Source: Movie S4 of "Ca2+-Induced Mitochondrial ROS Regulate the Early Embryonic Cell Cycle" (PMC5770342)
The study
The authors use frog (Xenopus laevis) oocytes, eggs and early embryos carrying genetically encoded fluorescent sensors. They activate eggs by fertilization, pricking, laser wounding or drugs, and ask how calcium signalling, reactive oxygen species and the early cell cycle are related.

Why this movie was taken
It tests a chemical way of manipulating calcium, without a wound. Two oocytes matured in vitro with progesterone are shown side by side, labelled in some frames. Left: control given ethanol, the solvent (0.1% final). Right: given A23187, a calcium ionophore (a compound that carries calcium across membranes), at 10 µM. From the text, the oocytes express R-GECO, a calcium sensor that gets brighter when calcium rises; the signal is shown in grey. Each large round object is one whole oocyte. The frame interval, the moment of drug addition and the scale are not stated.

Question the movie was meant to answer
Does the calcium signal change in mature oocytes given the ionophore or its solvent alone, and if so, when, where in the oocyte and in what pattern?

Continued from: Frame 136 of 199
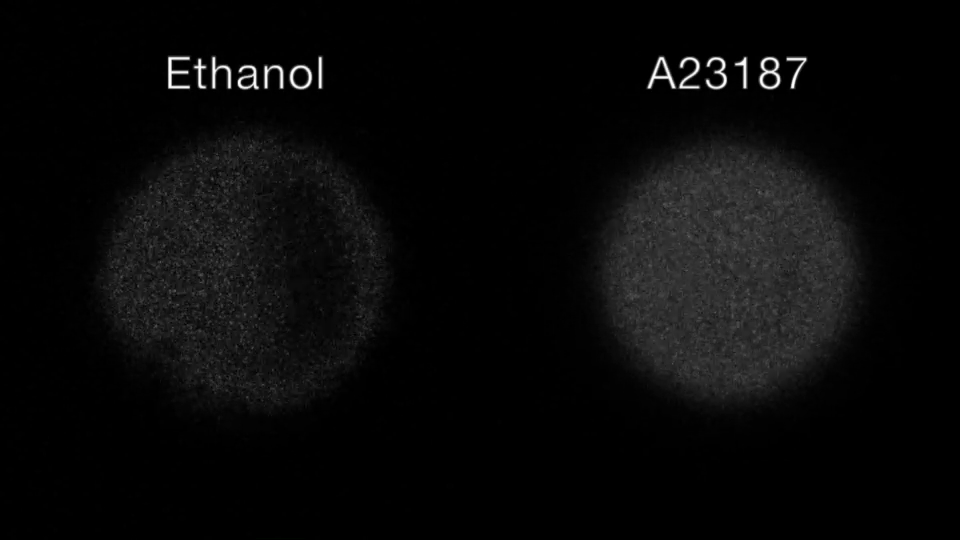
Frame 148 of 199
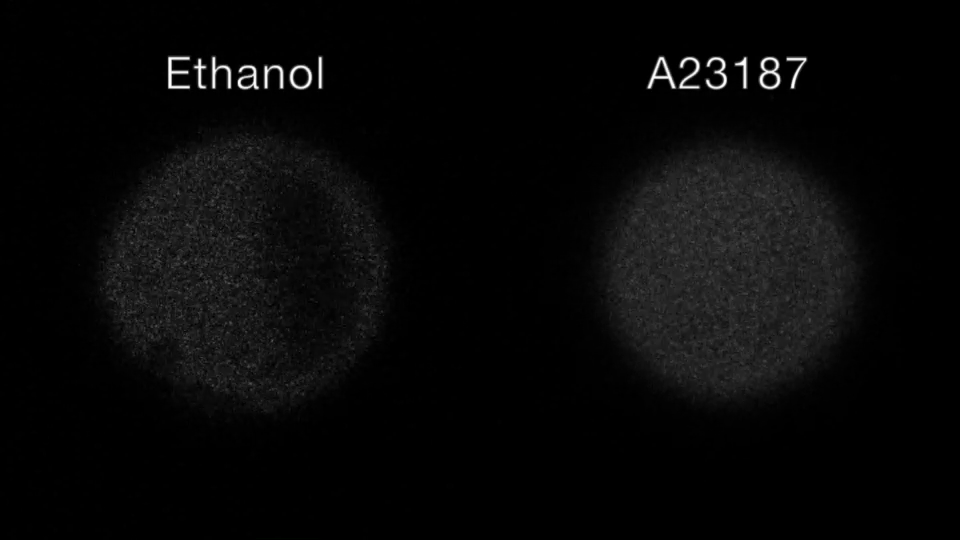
The ionophore oocyte is now bringing its calcium down somewhat faster, still across the whole face. R-GECO loses about a fifth of its brightness over these twelve frames, roughly 40% more per frame than in the last interval, with no second wave, local flare or sudden drop. The signal has not levelled off, so A23187 is not yet holding calcium at a fixed raised level: SERCA is probably gaining on leak and entry, and the control's constant signal makes bleaching an unlikely cause. The cell is now only moderately brighter than the control's brighter side, but against its own pre-wave baseline it remains clearly elevated.

No region is visibly leading the recovery. The outline, about 13% below its pre-wave diameter, is close to its narrowest. From other work, a calcium rise needs to last only minutes for CaMKII to commit the egg to destroying Emi2 and leaving meiosis; without a time scale or cell-cycle marker, this movie cannot show whether that has happened.

The ethanol oocyte stays at its low, patterned baseline.

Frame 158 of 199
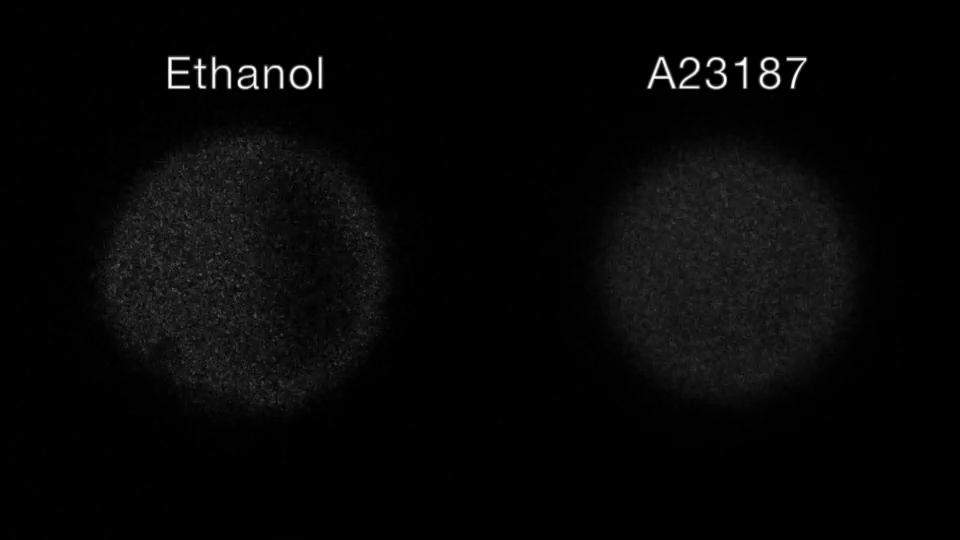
The ionophore oocyte is lowering its calcium faster again, still across the whole face. R-GECO falls over these ten frames by more than in either of the last two intervals, losing over a quarter in small steps without a sudden collapse, and is now close to the control's brighter side, though still above the cell's own pre-wave baseline. SERCA may be gaining ground as release channels close, but the sensor could exaggerate this. As calcium leaves the upper part of R-GECO's range, its steep response should turn an unchanged rate of removal into faster dimming.

The control's brighter side holds its signal through the same imaging, which makes general bleaching a weak explanation, although calcium-bound sensor could bleach faster. The continued fall also argues against A23187 clamping calcium at a high level, at least so far.

The outline has stopped narrowing, at about 13% below its pre-wave diameter, so the probable cortical contraction no longer deepens as calcium falls. No recovery edge or second wave appears, and the ethanol oocyte remains quiet.

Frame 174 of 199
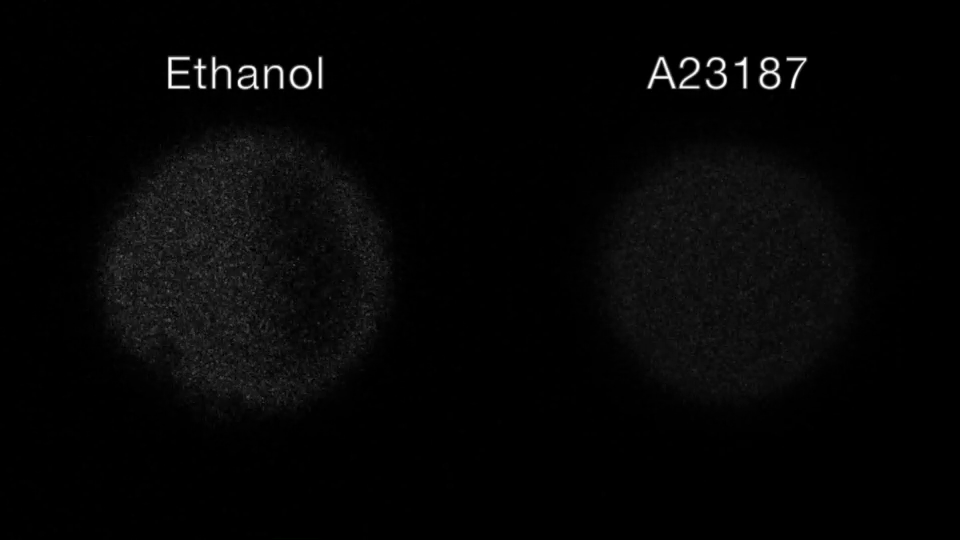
The ionophore oocyte has now cleared most of its calcium rise. R-GECO falls across the whole face until it is clearly dimmer than the control's brighter side, restoring the pre-wave order of the two cells. Most of the drop comes in the earlier part of this interval and the later frames dim less, so calcium may be settling toward a new balance between pumping and leak. The signal is still about two-thirds above this cell's own resting level.

A23187, if still present, is therefore not strong enough to keep calcium high against SERCA and whatever export remains. This fits a drug that mainly triggered release, with the transient ending as release channels closed or stores ran down; whether calcium went back into the ER or out of the cell cannot be seen. No recovery edge or second wave appears.

The outline now widens again, from about 13% to 11% below its pre-wave diameter. Relaxation as calcium falls supports a reversible cortical contraction, which is known in activated Xenopus eggs to end with the calcium transient (PMC11121189). The ethanol oocyte keeps its size, signal and pattern, so general bleaching remains an unlikely cause of the fall.

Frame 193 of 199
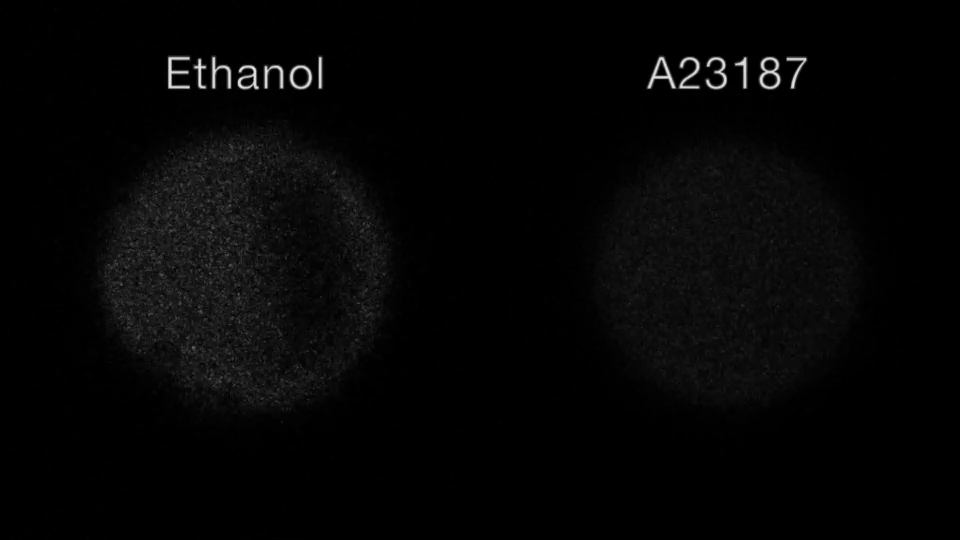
The ionophore oocyte is settling toward its resting calcium level, completing a single long transient. R-GECO dims slightly more across the whole face early in this interval, then hardly changes, with no local flare, second wave or recovery edge. It levels off about 40% above its pre-wave signal, a remainder of only about 4% of the peak rise. SERCA probably now nearly balances leak and any A23187-carried entry at slightly raised calcium, although a small change in sensor amount or cell shape could also leave such a residue. The quiet cannot show whether the ER has refilled or could support another wave.

The outline keeps widening, to about 8% below its pre-wave diameter, so the cortex is probably relaxing as calcium returns. The ethanol oocyte keeps its low, patterned signal with no calcium rise and no change in size. Within this one pair, then, solvent evoked no wave, whereas the ionophore oocyte produced one wave from one margin, a cell-wide plateau, a slow recovery and a reversible narrowing.

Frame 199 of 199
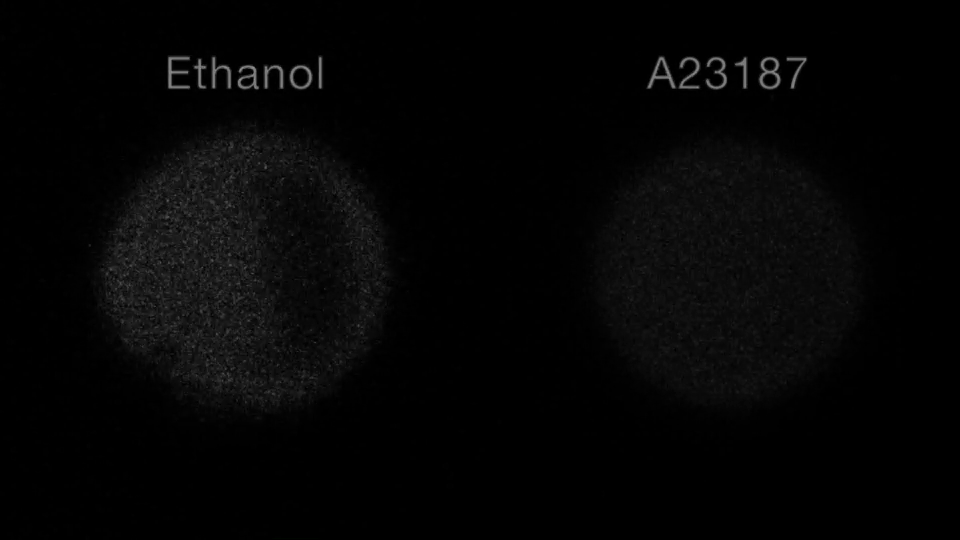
Neither oocyte visibly changes its calcium in these last frames. The captions fade, but R-GECO loses only about 2% in the ionophore oocyte and nothing measurable in the control, so both cells' signals can still be read. The ionophore oocyte stays even across its face, with no focal rise or front, and the control keeps its fixed darker zone.

The ionophore oocyte therefore ends near rest, still slightly above its pre-wave signal, after one transient and without a second wave even if A23187 is still present. Its release channels may be refractory or its stores only partly refilled, or the remaining drug may be too little to reach threshold again; the movie cannot separate these.

The control's quiet also has a limit. Its fluorescence shows that sensor is present, but this cell was never seen to respond to anything, so its ability to make a wave is assumed from its sharing the same maturation treatment.

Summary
A mature Xenopus oocyte keeps cytosolic calcium low beside a loaded ER store, and a sufficient local rise can make release self-propagating. R-GECO stayed near baseline in both cells until frame 73. In the A23187 oocyte, calcium rose at one margin at frame 74, and by frame 76 a sharp front was entering resting cytoplasm. It passed mid-cell by frame 80 and had crossed the visible face by about frames 86–88. Its steady pace, about a sixth of the cell's width per new image (each image is shown twice), and its sharp edge favour relay by calcium-induced release, probably through IP3 receptors, over diffusion or uniform ionophore entry. Each region peaked as the front passed, relaxed by about a fifth within a few images, then joined a cell-wide plateau that declined gradually, with a faster fall in R-GECO between about frames 136 and 166. SERCA probably did most of the clearing, because the plasma membrane calcium pump is removed from the surface during maturation (PMC6028574). By frame 193 the signal had levelled off about 40% above its pre-wave value, some 4% of the peak rise. The cell's outline narrowed by about 13% up to frames 148–158 and then partly widened again, probably a reversible cortical contraction. The ethanol oocyte showed no calcium rise and kept its size. The captions fade at the end, but the cells' signals do not. Without a frame interval, these times cannot be converted to seconds.

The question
Yes, within this one pair. The ionophore oocyte produced a single calcium wave from one margin (frames 74–76), which crossed the visible face (frames 76–86), became a nearly even plateau (frame 90) and recovered slowly as a whole (frames 98–193). The oocyte given solvent alone showed no rise, focus or wave in any frame, and its steady signal argues that bleaching does not explain the recovery.

The movie answers the pattern and place clearly for the visible face, but timing only partly: drug addition and frame interval are unknown, so neither latency nor speed can be given. The hidden side and deep cytoplasm are not seen. One cell per treatment cannot show reproducibility, and the control was never shown able to respond.

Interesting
1. One margin started the whole response, although the drug was presumably all around. A23187 may have reached that side first, or that cortex may have the lowest release threshold. I am confident of the single visible origin, not its cause. In this study's other movies, external EGTA or an overexpressed IP3 phosphatase confines wound-triggered calcium to the wound; the same tests would show whether the ionophore wave also needs outside calcium and IP3. Vary the side of drug delivery and mark the animal pole.

2. The front straightened as it crossed (frames 80–84), suggesting that release travelled mainly through outer cytoplasm. Confidence is moderate, because a broad origin or viewing geometry could do the same, and the even steps right up to the far margin are not what a constant-speed wave on a sphere should show. Image from several sides or optically section transparent egg regions.

3. The oocyte narrowed after the wave and widened again as calcium fell, while the control did not change. Activated Xenopus eggs are known to make a reversible, calcium-dependent actomyosin contraction of the cortex (PMC11121189), which is the likely cause. I am confident of the change in fluorescent outline, less of its mechanism, since no cytoskeletal marker is present. Image actin or pigment together with calcium.

4. Late recovery was roughly uniform and far slower than recruitment, with no second wave. Drug-induced leak and missing plasma membrane pumps may prolong the tail, while refractory channels or depleted stores may prevent repeats. I am confident of the pattern, but not the mechanism. Compare with fertilized eggs, wash out A23187, measure ER calcium, and use a lower-affinity sensor to exclude saturation.

